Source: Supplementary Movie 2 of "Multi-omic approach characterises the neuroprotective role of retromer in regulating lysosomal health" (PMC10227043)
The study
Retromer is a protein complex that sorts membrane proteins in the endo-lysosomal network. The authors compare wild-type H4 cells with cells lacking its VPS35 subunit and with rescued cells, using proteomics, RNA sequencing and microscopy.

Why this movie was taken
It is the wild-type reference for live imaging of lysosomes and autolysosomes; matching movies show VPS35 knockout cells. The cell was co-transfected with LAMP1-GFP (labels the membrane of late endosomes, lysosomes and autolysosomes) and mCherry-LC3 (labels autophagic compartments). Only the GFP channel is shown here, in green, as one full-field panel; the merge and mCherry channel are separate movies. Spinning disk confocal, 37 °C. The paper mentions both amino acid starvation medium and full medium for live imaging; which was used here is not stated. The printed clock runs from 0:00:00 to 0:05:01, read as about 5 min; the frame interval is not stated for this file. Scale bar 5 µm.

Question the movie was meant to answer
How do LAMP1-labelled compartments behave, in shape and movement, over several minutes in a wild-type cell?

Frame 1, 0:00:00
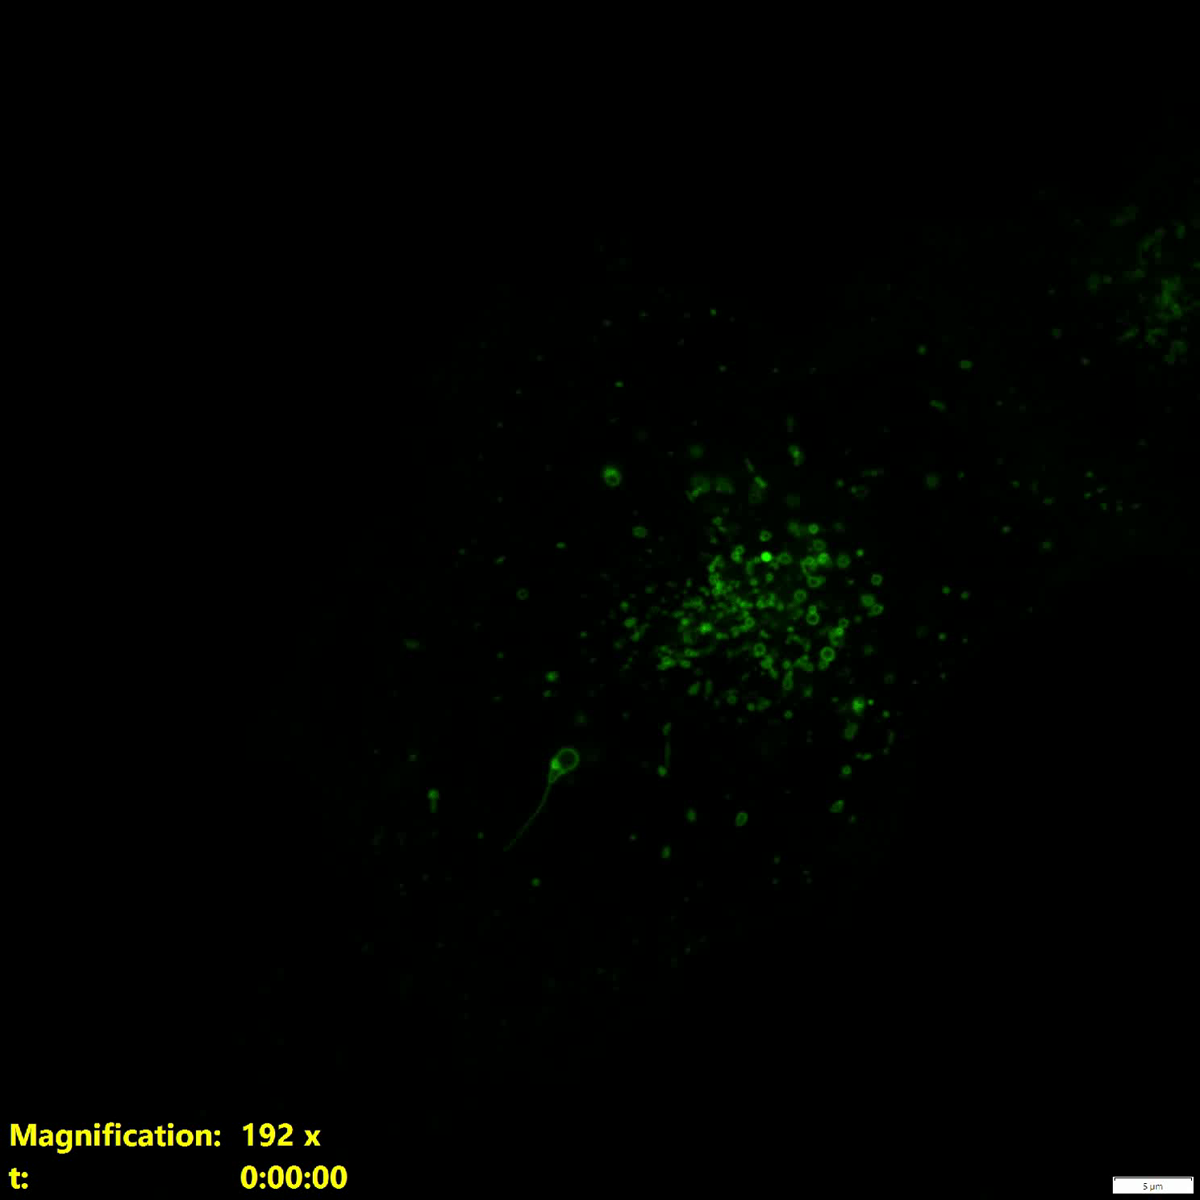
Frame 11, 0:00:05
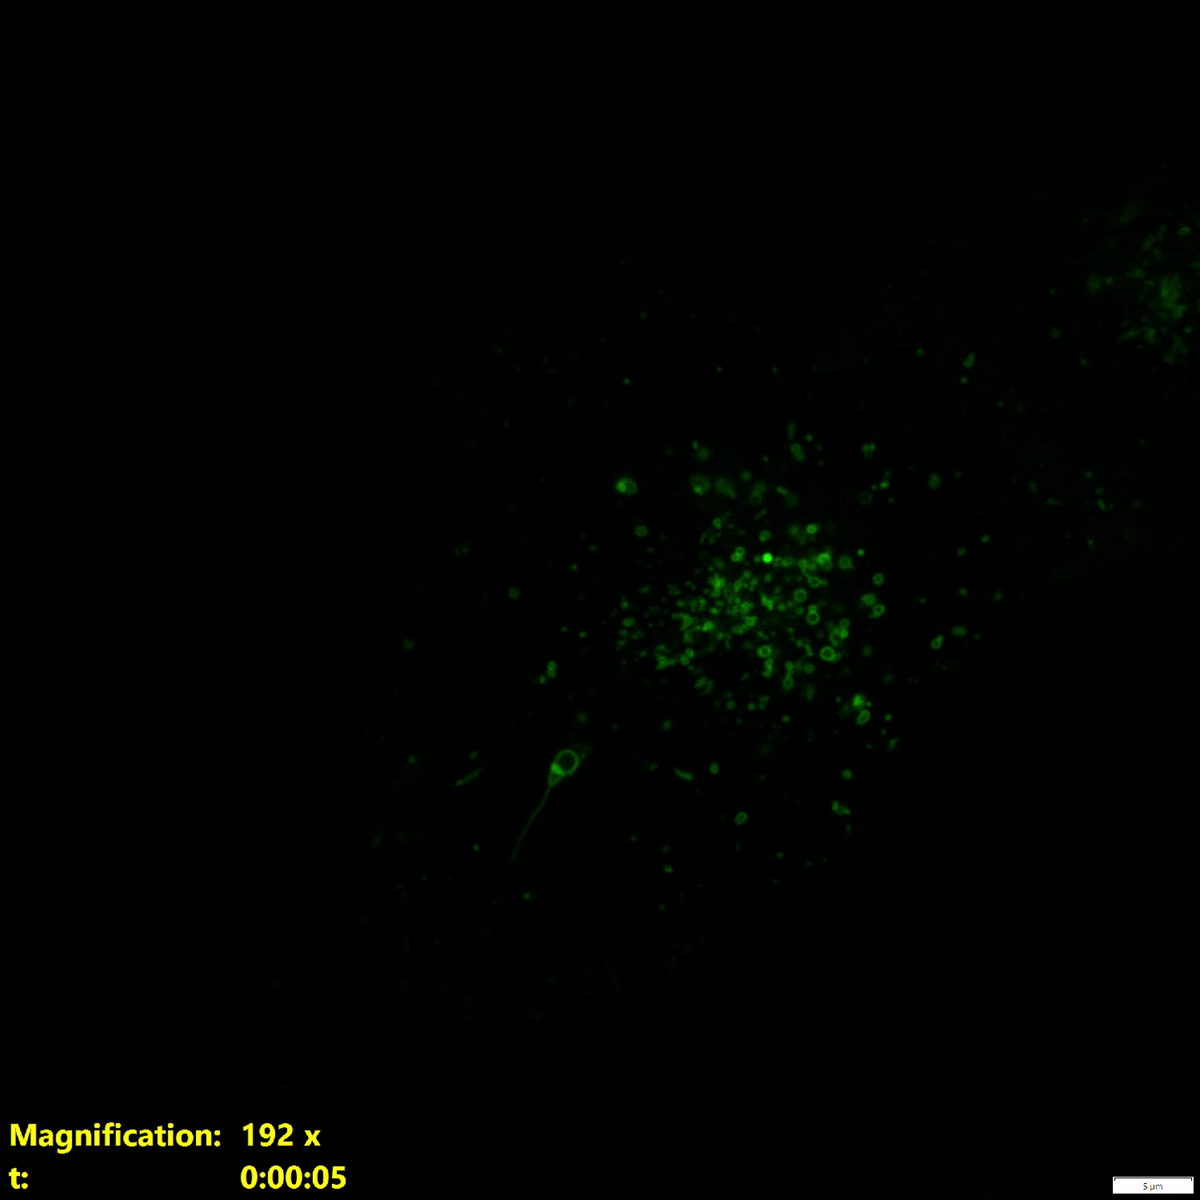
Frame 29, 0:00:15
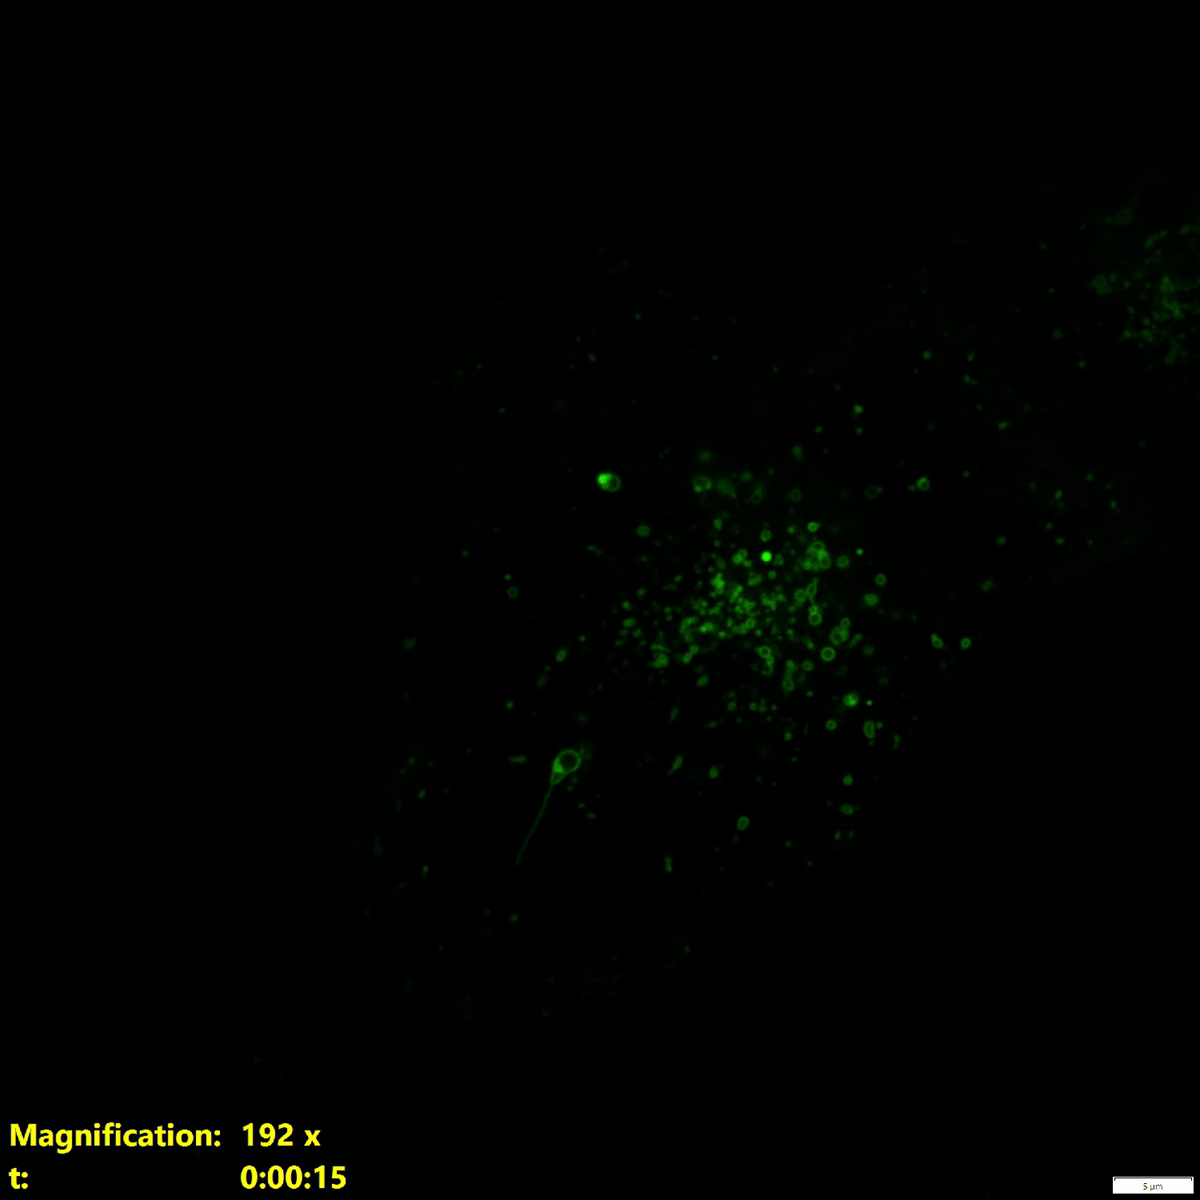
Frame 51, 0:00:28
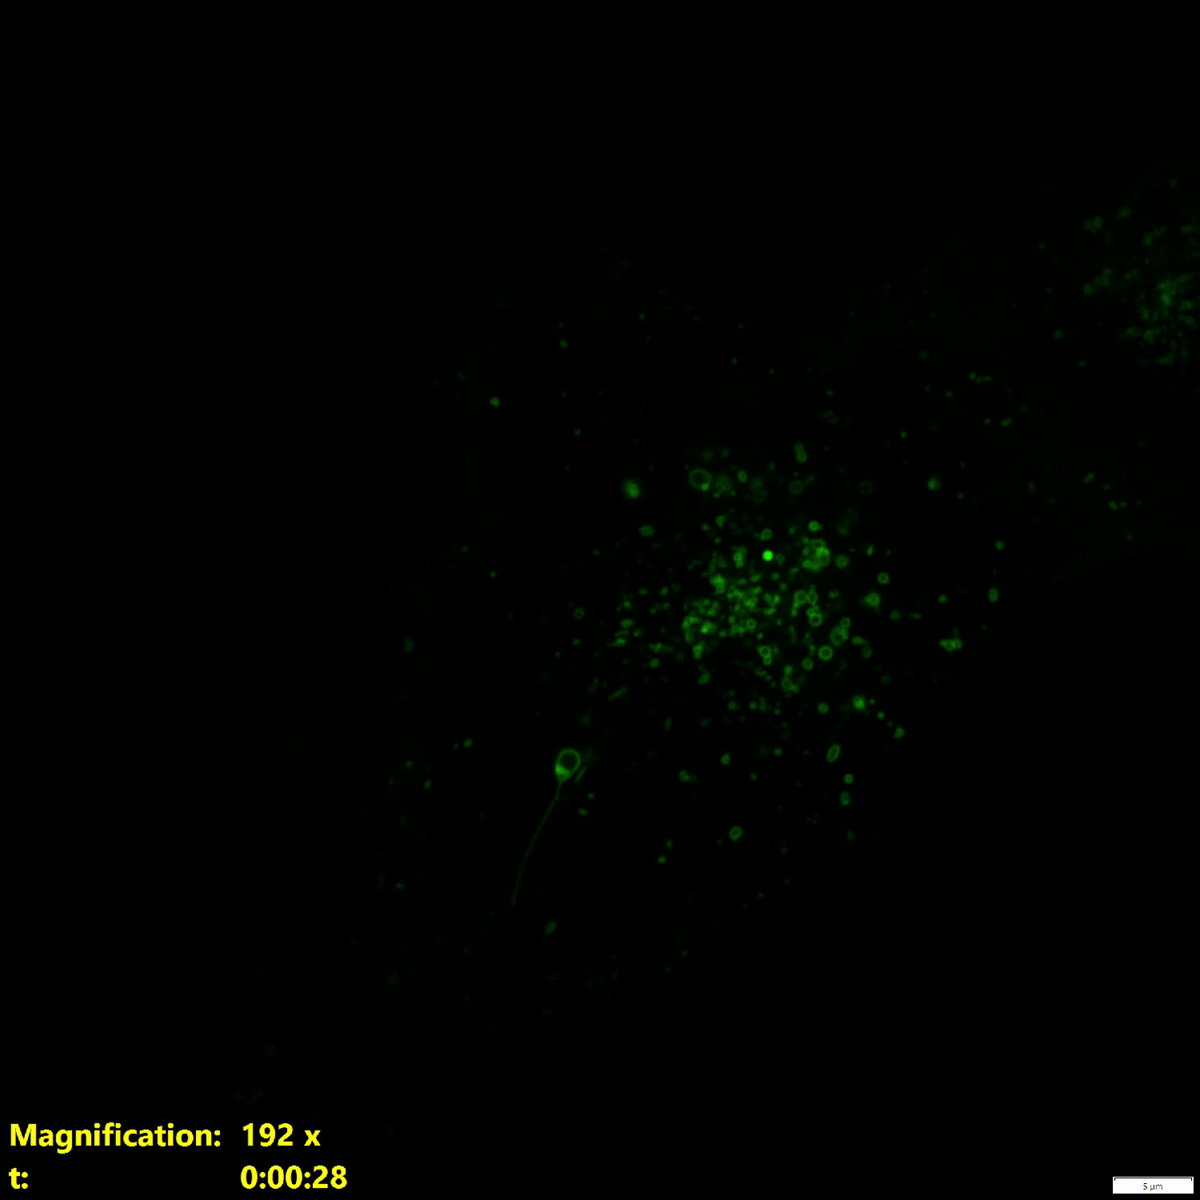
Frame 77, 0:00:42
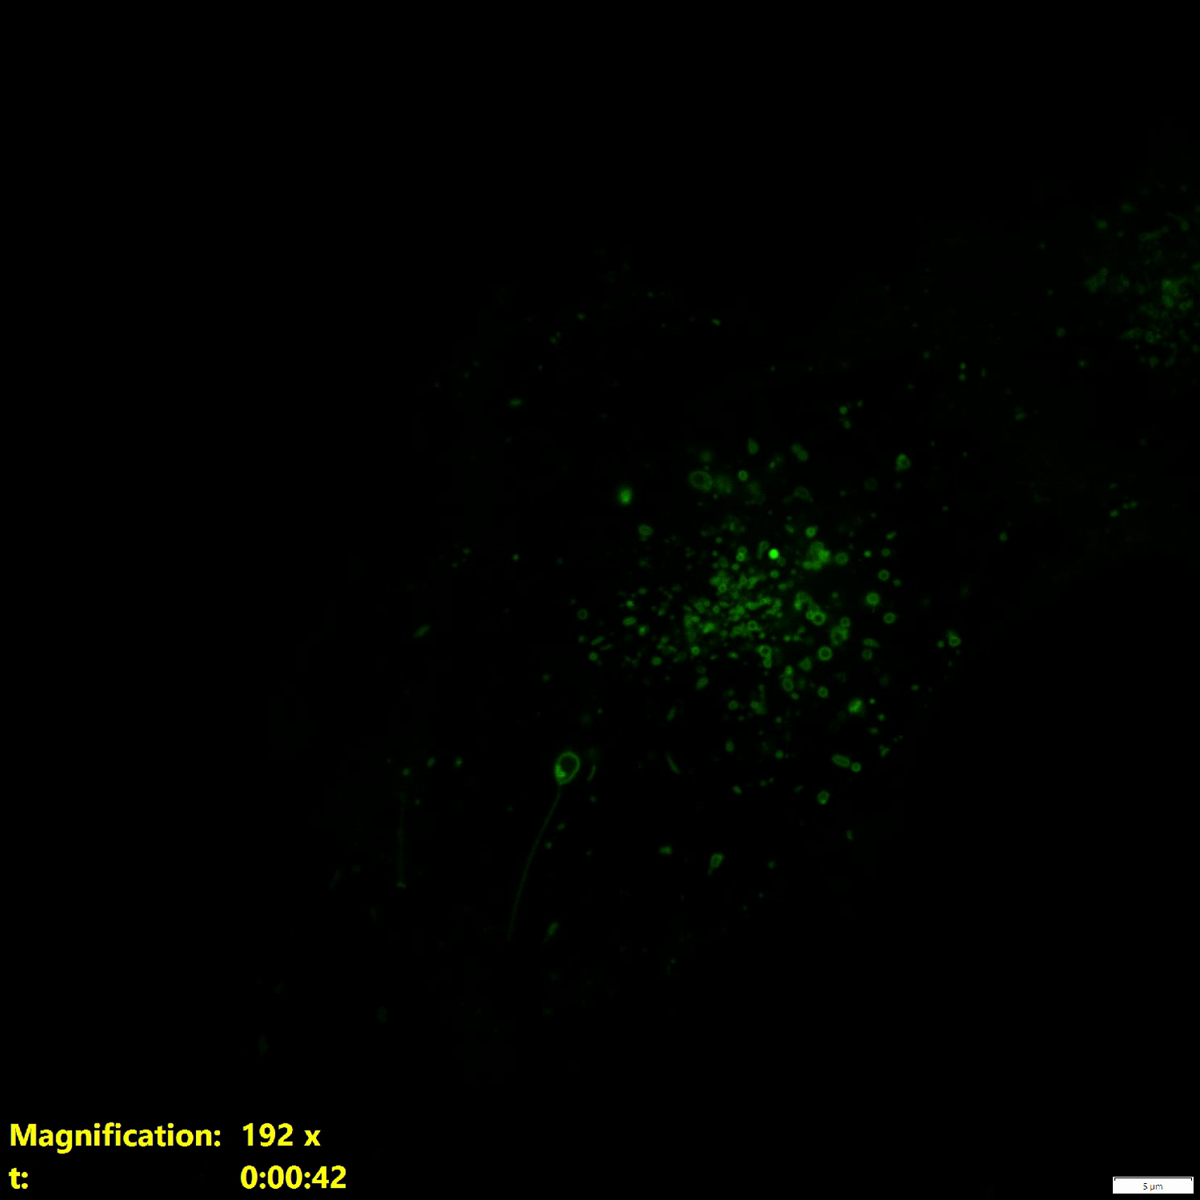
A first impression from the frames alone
The tubulating autolysosome may be two compartments: a nearly closed ring joined to a separate LAMP1-rich cone or bulb that makes the tubules. If the autolysosome simply drew a tubule from its own wall, its outline should open into the tubule. Instead a bright LAMP1 band often crosses the neck (0:05, 0:15), with a cone beyond it from which the tubule leaves. When the tubule is lost (2:17-2:20), the bulb sits as a distinct lobed body beside an apparently closed ring. It lies on another side of the ring by 2:26, and at 3:43 and 4:04 it looks like a small ring of its own. At 2:48 it blends into the vesicle's contour, which argues for continuity. The companion recording puts LC3 in the large vesicle. A docked, hemifused or incompletely fused lysosome could therefore be the real source of the tubules, and retrieval would start at a contact site rather than from a uniform autolysosome. This goes against the earlier lean toward a membrane domain. The two-compartment reading is inference; optical overlap or a folded membrane could look the same.

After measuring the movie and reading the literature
Autolysosome carries a lasting LAMP1-bright body
In one wild-type cell, one tubule-forming digestive vesicle kept a bright clump of lysosomal membrane protein at its neck for five minutes, while its autophagy marker showed no gap between the vesicle and the lobe that makes tubules; whether the clump is part of the vesicle or a docked lysosome cannot be told.

The tests that would decide this (bleaching, lumenal dye, tomography or a z-stack) cannot be run on these files. All wild-type evidence is one vesicle in one cell.

The bright body is real. It exceeded control positions on the opposite ring wall by more than 1.25-fold in 540 of 540 frames, unsaturated, while it swung round the ring and moved out to 1.6 µm from its centre at frames 232-257. The first reader's descriptions hold: band and cone, lobe beside a near-closed ring, change of side by frame 262.

The claim that ring and cone are separate compartments fares poorly. If the ring were sealed at the neck, autophagy marker LC3 should dip there. It was at or above the ring-interior mean in 15 of 15 frames when the ring looks most closed, and in 540 of 540 overall, though this uses the brightest point of an arc. The widest path from ring to lobe lost almost nothing (median 0.94-1.0, worst frame 0.59), while a separate neighbouring vesicle showed a gap. GFP rose only about 20% at the neck, too little for a strong septum, though a thin one could hide. Protrusions also appear at the ring wall away from the body at frames 14-20 and 145-175; touching tubules are not excluded.

The body itself is undecided. I favour packed or folded membrane of the same compartment (0.5) over a docked or partly fused lysosome (0.32). For the latter, the body was LC3-poor in 39 of 39 frames at 232-270, and a tubule left its edge from frame 257 while an LC3-filled stub left the lobe. Against it, the body was not below ring lumen in 290 of 540 frames.

Specificity is poor. My earlier reading that the VPS35 knockout cell lacked such bodies was wrong: in 16 of 16 sampled frames its large ring has brighter LAMP1 compartments against it, some with their own lumen. This shows that separate compartments can stay pressed to a ring for minutes, and it raises the docking rival. In the wild-type cell a second LC3 vesicle also has a cap, without a long tubule in inspected frames, so a cap alone does not make tubules.

Fig. 7d pictures this vesicle but marks only tubules and carriers. The nearest opened paper, PMC8186482, shows pore-joined hourglass organelles with tubules in fixed knockout cells. What is left as new is one live example, of unknown mechanism.

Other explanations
(1) Bright body is a docked, hemifused or incompletely fused lysosome and makes some tubules: about 0.32, raised after the KO check. For: discrete, 540 of 540 frames, moves round the ring, LC3-poor in 39 of 39 frames at 232-270, NE tubule from its edge, persistent neighbours on the KO ring. Against: LC3 not lower than ring lumen in 290 of 540 frames; the simultaneous SW stub is LC3-filled and leaves from the lobe/ring side. (2) First reader's full form, closed ring plus a separate cone/bulb that makes all tubules: about 0.06. For: near-complete ring and a weak wall rise at the neck. Against: neck LC3 15 of 15 frames at or above lumen; LC3 in cone and tubules. (3) Separate lysosome overlapping in z: about 0.1. For: single plane. Against: 5 min together, shared outline. (4) Display, focus or saturation artefact: about 0.02; unsaturated, also in the close-up export and Fig. 7d. The two colours are taken in turn (about 2 frames/s), which blurs colour comparison in fast frames.

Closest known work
Nearest: PMC8186482 (opened, passages): hourglass profiles of late endocytic organelles joined by small pores, often with contiguous tubules, in VAMP7+VAMP8 knockout HeLa cells. Same: two-lobed joined organelles with tubules. Differs: knockout, fixed EM, no LC3, no live persistence. PMC6697732 (opened, passages): WHAMM and actin at tubule bases of autolysosomes. Same: specialised tubule base. Differs: not LAMP1 density. PMC9055556 (opened, passages): several lysosomes cluster on one autophagosome before fusion. Same: docked lysosomes. Differs: no tubulation in the passages. PMC9531306 (opened, passages): live LAMP1 lysosome reformation; no neck body in passages. PMC8514493 and PMC10002637: search openings only. Left as new: one live wild-type example of a 5-min LAMP1-bright body beside an LC3-filled neck that also makes tubules.

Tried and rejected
My first statement that the KO cell has no equivalent, based on three frames, was wrong and is withdrawn: 16 sampled frames show bright compartments against the KO ring. A general claim that the body is LC3-poor was narrowed: true in 39 of 39 frames at 232-270, only 250 of 540 overall. LC3/LAMP1 ratio of NE and SW tubules as an origin test: rejected, the NE path crosses other LC3 vesicles and SW ratios range 0.08-0.66. Pixel correlation of the two colours in the lobe: median about 0, uninformative. GFP septum test: side walls of a narrow neck give the same signal, so only moderate evidence. Neck LC3 uses an arc maximum, biased upward. A check ran out of memory; rerun as a check.

